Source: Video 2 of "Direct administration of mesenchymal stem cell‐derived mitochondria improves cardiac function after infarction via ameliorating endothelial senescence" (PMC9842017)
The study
The authors isolate mitochondria from human bone marrow mesenchymal stem cells (MSCs), inject them into mouse hearts after infarction or add them to cultured human umbilical vein endothelial cells (HUVECs), and test their effects, with fibroblast mitochondria as a comparison in many experiments.

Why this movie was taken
It is the live-cell part of tracking isolated MSC mitochondria in a coculture with HUVECs. HUVECs are labelled with CellTrace (green). MitoTracker Red was applied to the MSCs before their mitochondria were isolated, so red reports the added mitochondria or their dye. No oxidant treatment is mentioned for this imaging. Single panel, merged colours, Leica DMi8 inverted microscope, 37°C, 5% CO2. The methods give 24 h of culture in the imaging chamber; the frame interval is not stated. The printed clock starts at 0 but shows an invalid negative time in the last frame, so it cannot be used to time the end. Scale bar 25 µm.

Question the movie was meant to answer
Where is the red label relative to the green cells over time, and does this change?

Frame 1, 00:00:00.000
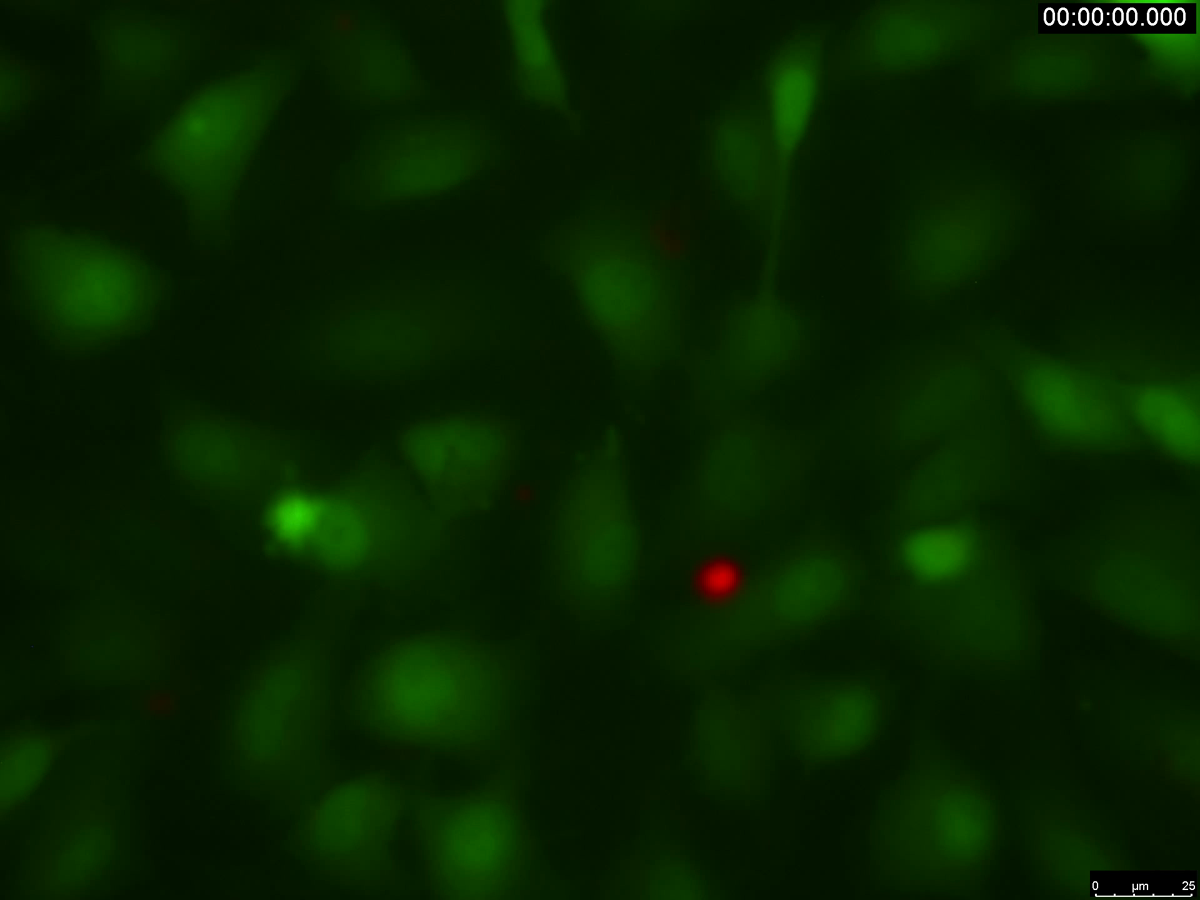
Endothelial cells from the umbilical vein form a sparse, living sheet here, and the experiment asks whether they take up mitochondria released from another cell type. CellTrace binds amines on proteins throughout each HUVEC, so it reports the cell body, brightest where the cell is thick around the nucleus and fading into the thin spread lamella. Most cells are flattened and attached with dim margins. One extends a long, thin process toward a neighbour, and a compact, blebbed, very bright body beside another cell is possibly a dying cell or its debris.

Endothelial cells are known to internalise particles by endocytosis and macropinocytosis, and cultured cells can take in isolated mitochondria, so uptake is plausible but not yet shown. At this first time point the MitoTracker label is mostly concentrated in one round body about 10 µm across, with only a few faint specks elsewhere. That is far larger than a single mitochondrion, so it is probably a clump, enlarged by widefield blur, though a stained donor-cell remnant is possible. It lies at the dim edge of one HUVEC, outside the brighter cell body. A widefield view cannot tell whether it floats above, adheres to or has entered the cell. The HUVECs otherwise show no obvious MitoTracker-labelled network.

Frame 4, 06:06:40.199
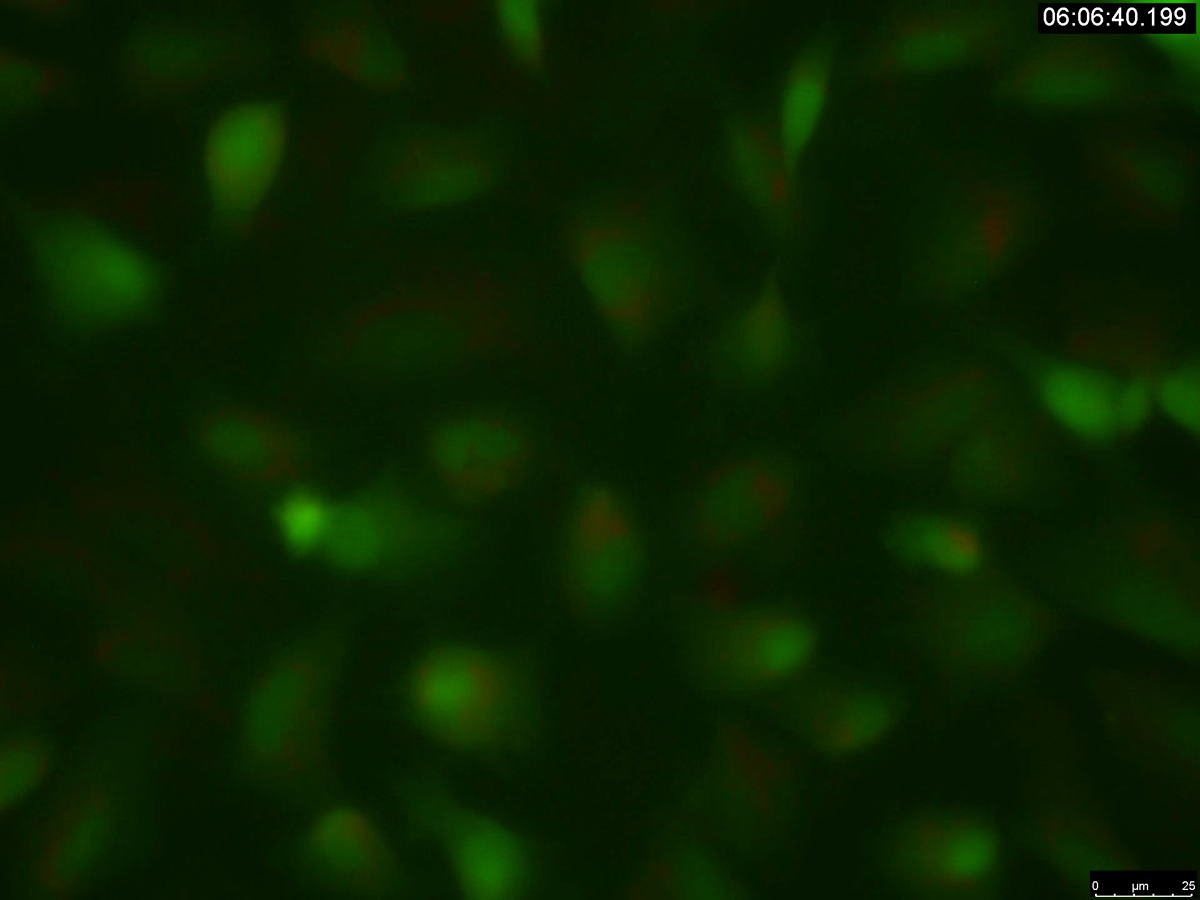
Over six hours the HUVECs gain MitoTracker signal while the large labelled body loses it. The body has lost about 70% of its total signal by two hours and about 90% by four, without breaking into visible pieces. Over the same period, faint label builds up gradually in many cells, including distant ones. By four hours it already forms curved threads and rings around the nucleus in several flat cells, and by six these are clearer. Their offset from the CellTrace peaks argues against simple bleed-through.

Two routes fit. HUVECs may have endocytosed dispersed mitochondria too dim to see at the start; in other cells, isolated mitochondria entered within 1-2 h and gathered near the nucleus [PMC4190914]. Alternatively, dye may have leaked from donor mitochondria and been drawn into the HUVECs' own; this happens between astrocytes and neurons without mitochondrial transfer [PMC13030966]. Judged by displayed brightness, the field gains roughly ten times what the body loses, so the body alone is probably not the source. Bleaching may contribute to its fading. The body stayed put while its neighbouring HUVEC shifted away, so that cell probably had not engulfed it.

The HUVECs remain motile: one pulls in its margins and rounds, and another near the field edge rounds, then appears as two bodies, possibly a division.

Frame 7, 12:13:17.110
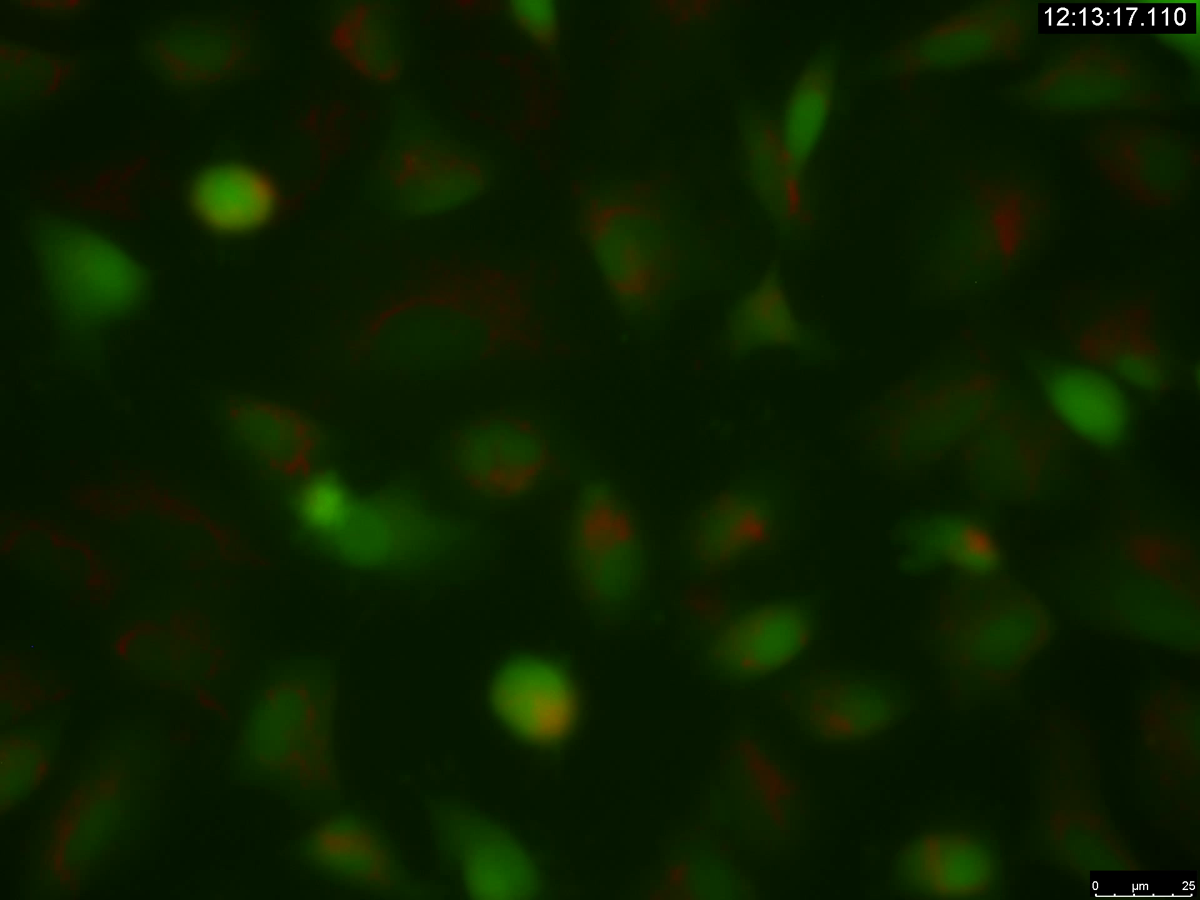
The HUVECs keep gaining MitoTracker signal, and the perinuclear layout seen by six hours becomes sharper and reaches more cells. Broad, flat cells show fine curved threads bordering a dark nucleus, while more compact cells hold a dense patch at one side of it. The signal rises steadily across the field, although a few CellTrace-bright cells show little. Threads in so many cells look like the HUVECs' own mitochondrial network, which strengthens the case for dye transfer. Donor mitochondria that entered and fused with that network could look similar. The original large body leaves only a faint residue, so it cannot be followed into any cell.

Two HUVECs withdraw their margins and become round, one by about eight hours and the other by ten, concentrating both labels in a thicker body. Neither has divided by twelve hours; the first has stayed round for about four hours, longer than a typical mitosis, so detachment or stress is possible.

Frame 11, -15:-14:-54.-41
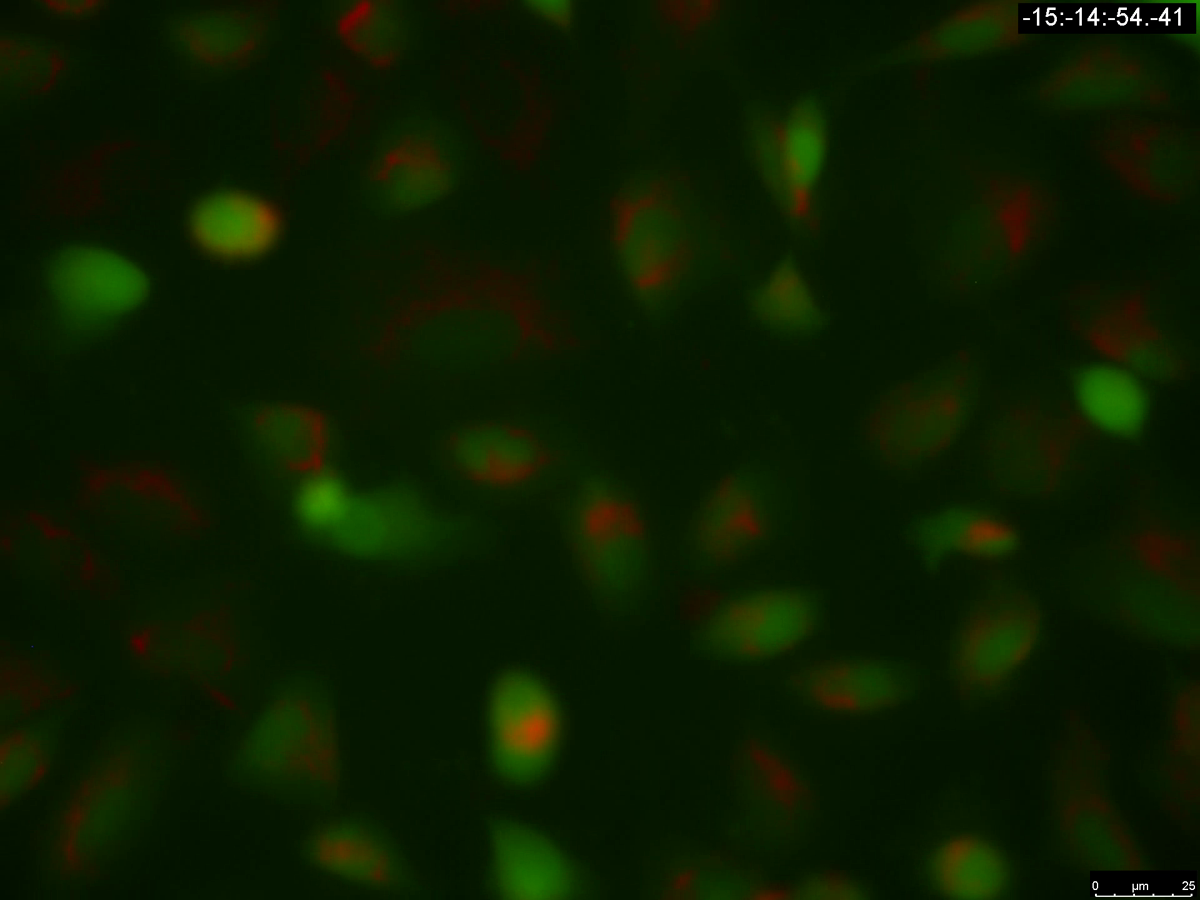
The HUVECs keep their MitoTracker signal and strengthen it modestly, with perinuclear patches and threads becoming more distinct in the same cells. No labelled particle is seen entering a cell, so this interval shows retention and some further gain without settling uptake versus dye transfer. Several of the brightest CellTrace cells still show almost none, so bleed-through does not explain the pattern. Those cells may have taken up less label or have less polarised mitochondria.

The two round HUVECs remain rounded past 16 hours without dividing. In the lower one, MitoTracker condenses into a compact patch that changes side as the body turns or deforms, whereas mitotic cells usually disperse mitochondria. Prolonged detachment or stress is therefore more likely than normal mitosis, though arrest is not excluded. Other HUVECs retract too: one at the left loses its pointed margins, and a small triangular cell loses the thin process reaching its neighbour. Light exposure or culture stress could contribute.

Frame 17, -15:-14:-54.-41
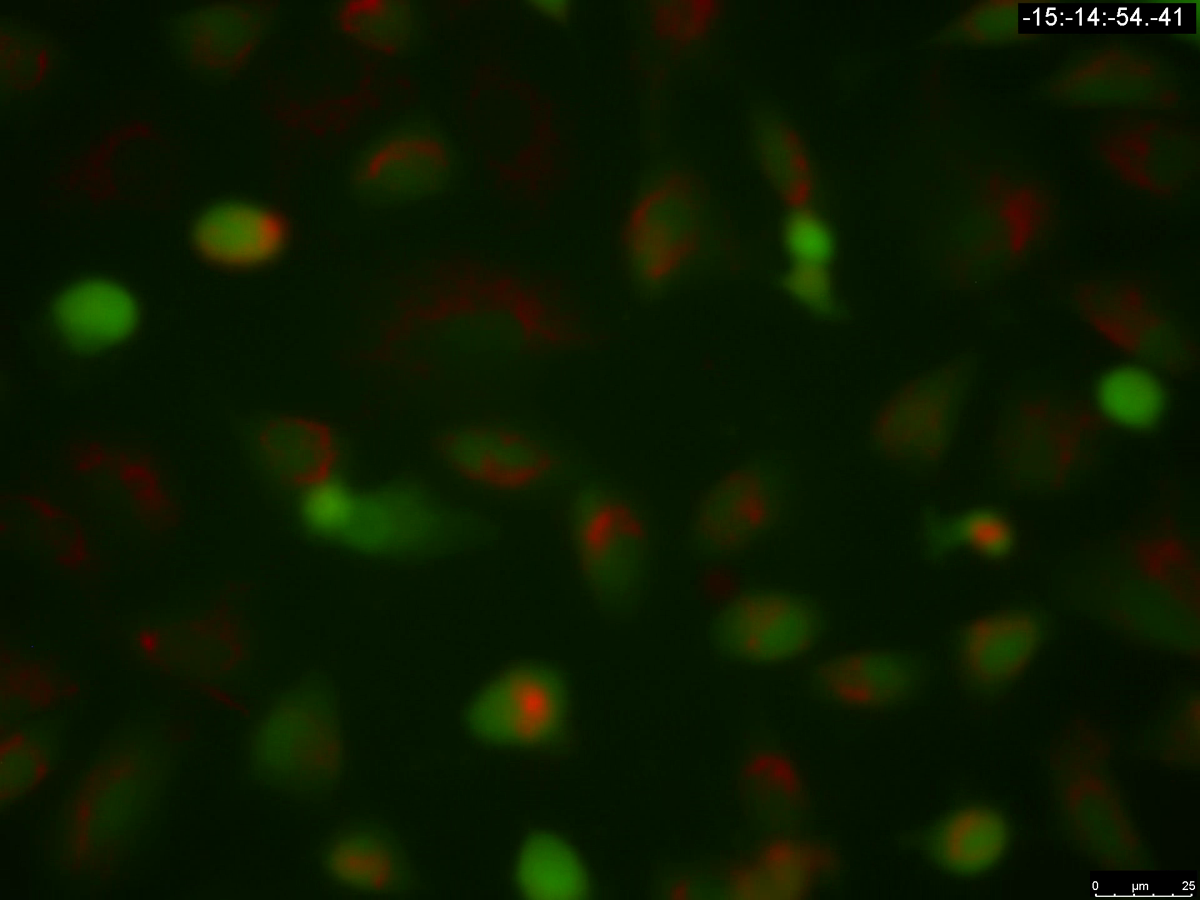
The HUVECs hold their MitoTracker signal in the same perinuclear arcs and threads, with little further overall gain, while the more visible changes are in cell shape and contact. A CellTrace-bright cell with almost no MitoTracker had overlapped a slender neighbour. It slides off quickly, rounds up and lodges between that neighbour and the small triangular cell, which had briefly extended a process upward. The labelled strand stays in the slender cell, so overlapping cells can mimic co-localisation in this widefield view.

Label is not stable everywhere. In one spread cell at lower left, a clear ring of MitoTracker threads around the nucleus blurs into weak haze before the cell changes shape much. Falling mitochondrial potential or fragmentation could do this, as could the cell thickening out of focus. Several MitoTracker-poor cells also round further; weak attachment or low potential could link these traits, but poor uptake remains possible.

The lower of the two long-rounded HUVECs still has not divided, but it broadens and forms a pointed margin, possibly respreading. That makes irreversible detachment less likely for this cell. Its MitoTracker patch remains compact and eccentric, while the other round cell keeps its label as a cap at one end. Donor uptake and dye transfer remain unresolved.

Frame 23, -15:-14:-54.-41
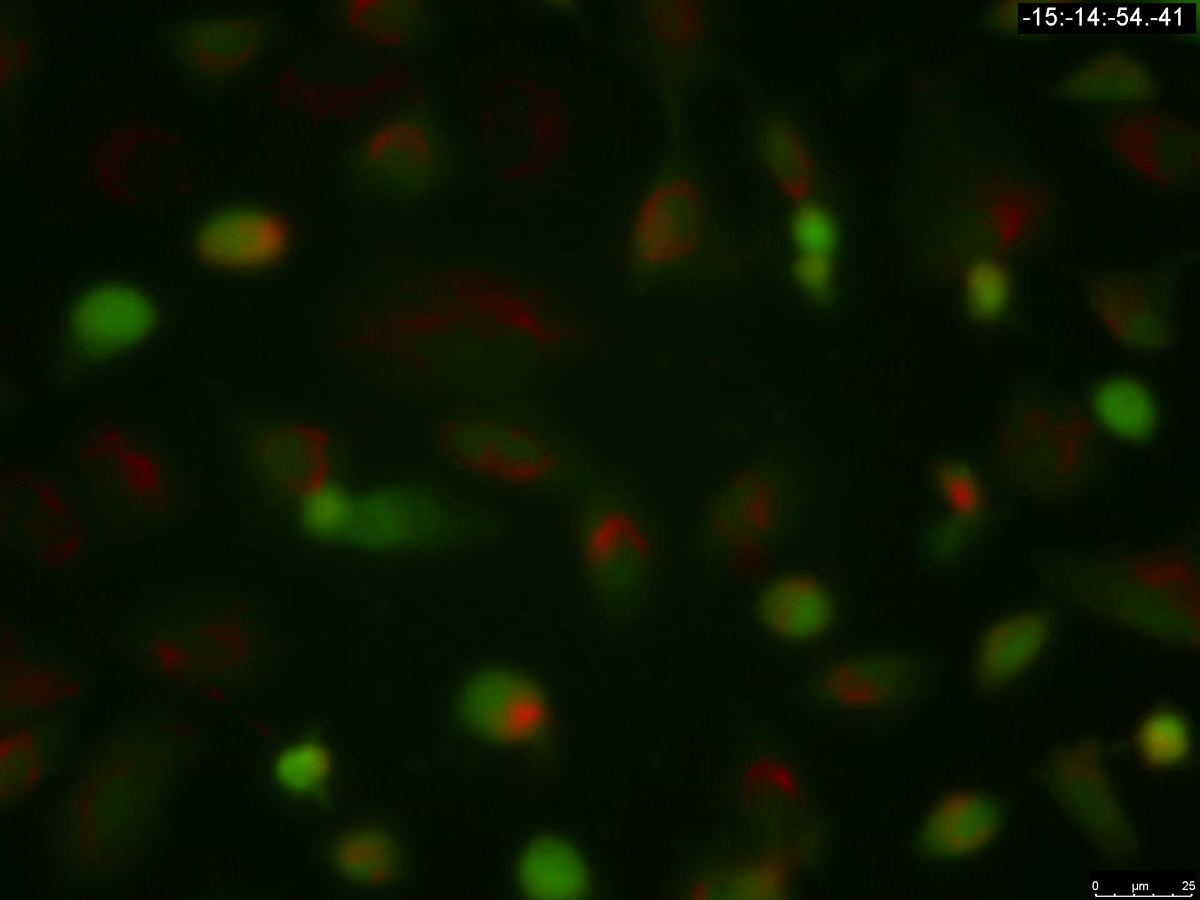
The HUVECs now lose spread area without gaining much extra MitoTracker label. In the right half, a broad, faintly labelled cell abruptly disappears as a compact body carrying both labels appears just above its former position. This is probably the same cell after rapid retraction, though the jump leaves a gap in tracking. At lower left, the cell whose MitoTracker threads had blurred pulls in later, leaving thin processes that are probably retraction fibres still attached to the substrate. The small triangular cell also rounds, and another round cell enters from the right edge. Actomyosin contraction with weakening adhesion would fit, and stress or light damage could drive it, but death is not shown.

A thin MitoTracker-bearing process spans from a flat neighbour to the lower-left cell as it retracts. It draws out to nearly 20 µm, then looks broken. It may hold a stretched mitochondrion, but no label is seen passing between the cells.

Rounding stacks cytoplasm and mitochondria in depth, so the stronger label overlap in these cells need not mean new uptake. Flat cells keep their perinuclear arcs, slightly dimmer in places, possibly from focus or bleaching.

The lower long-rounded HUVEC loses its pointed margin and rounds again, so its suggested respreading was not sustained.

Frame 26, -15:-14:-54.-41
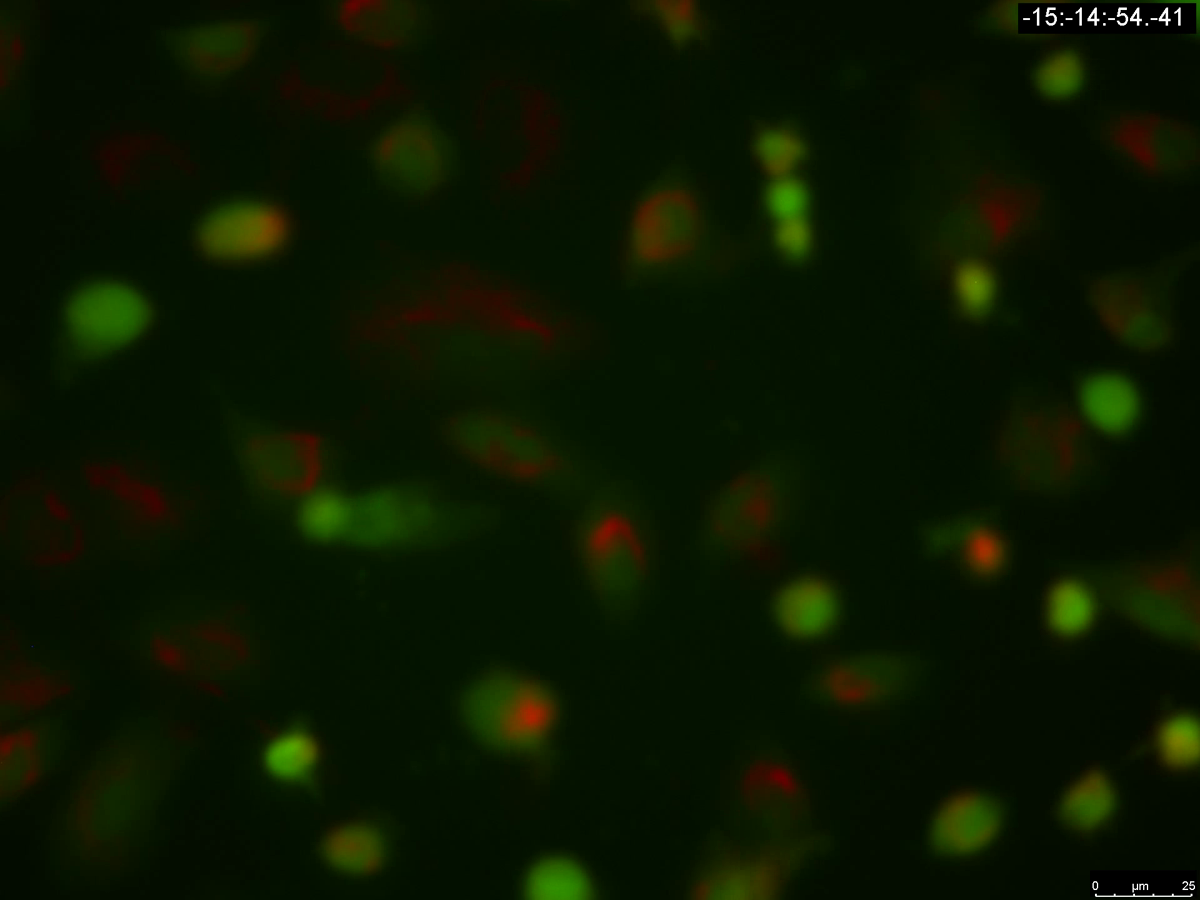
The HUVECs continue to lose spread area, and the right half now contracts cell by cell, still without clear new MitoTracker label. The oval cell and the cell near the upper right corner round first, followed by the small spread cell near the lower right. Around the same time, the thin process linking two cells along the top disappears. Last, the slender cell contracts into a small, spiky body, making a row of three. Similar changes in several cells, with no division seen, suggest contraction and weakening adhesion from stress rather than mitosis.

The slender cell shows how shape affects the readout: its distinct MitoTracker strand becomes mixed with CellTrace as it rounds, so the greater overlap needs no new uptake.

A small MitoTracker-rich cell rounds while its faint CellTrace tail swings from below to its side, probably as a weakly anchored body pivots. The lower long-rounded HUVEC also keeps deforming, its patch shifting inward and back, so it remains mechanically active. Flat neighbours keep their arcs.

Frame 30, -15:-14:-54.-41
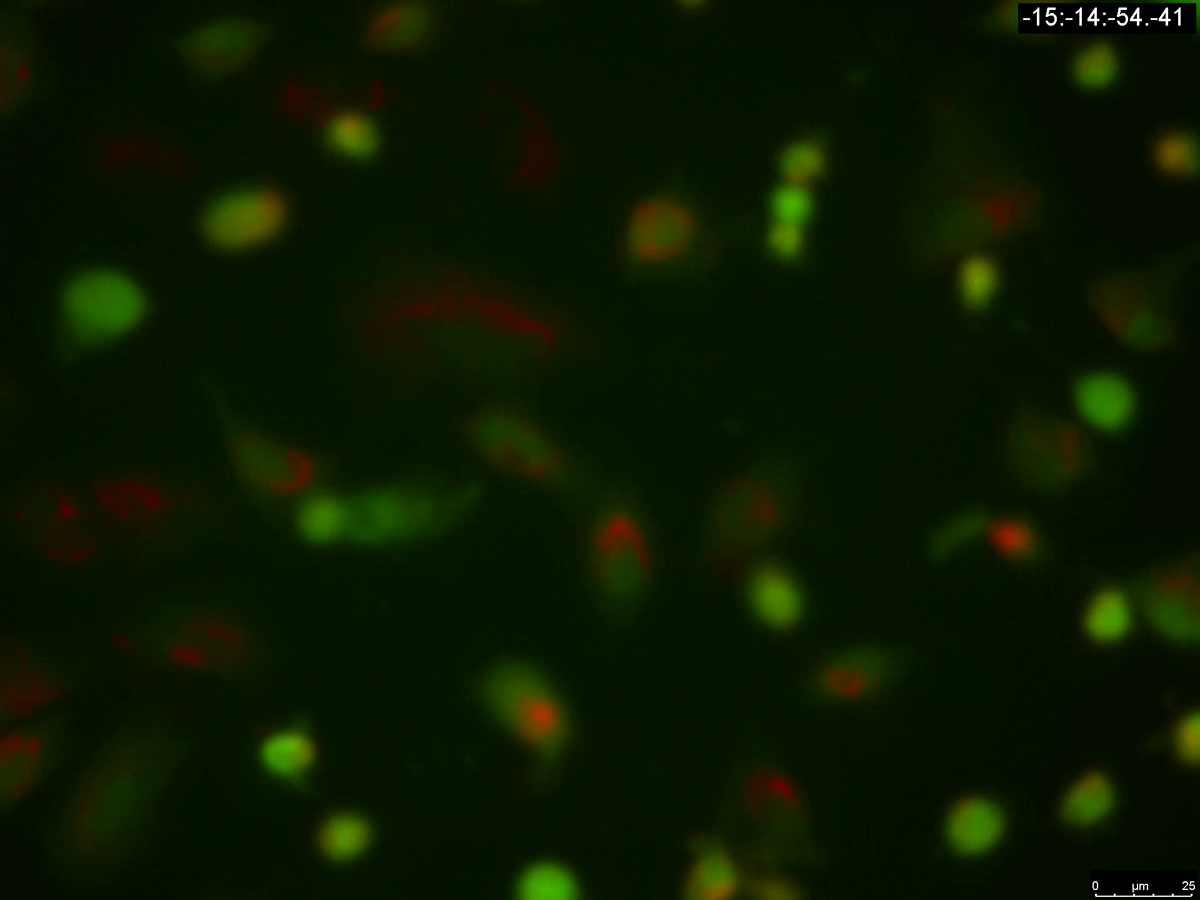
The HUVECs keep contracting, and rounding now spreads to upper cells while MitoTracker signal shows no clear overall rise. A partly spread cell near the top left compacts into a small body with both labels mixed, then slides onto a flat neighbour's MitoTracker arc, another overlap created by movement rather than uptake. A spread cell at the upper right also rounds, and the cell at the right edge draws in its broad margin. No division is evident, so weakening adhesion and contraction remain the better explanation, with the cause unknown.

The lower long-rounded HUVEC elongates again, its compact patch moving inward and then toward the narrower end, so its cortex is probably still contractile. The small MitoTracker-rich body swings around the end of its CellTrace tail, which stays roughly in place, suggesting that the tail is the anchor. Flat cells at the left keep threads and spots but rearrange them, fitting mobile mitochondria. Whether these came from donors or only took up their dye remains unresolved.

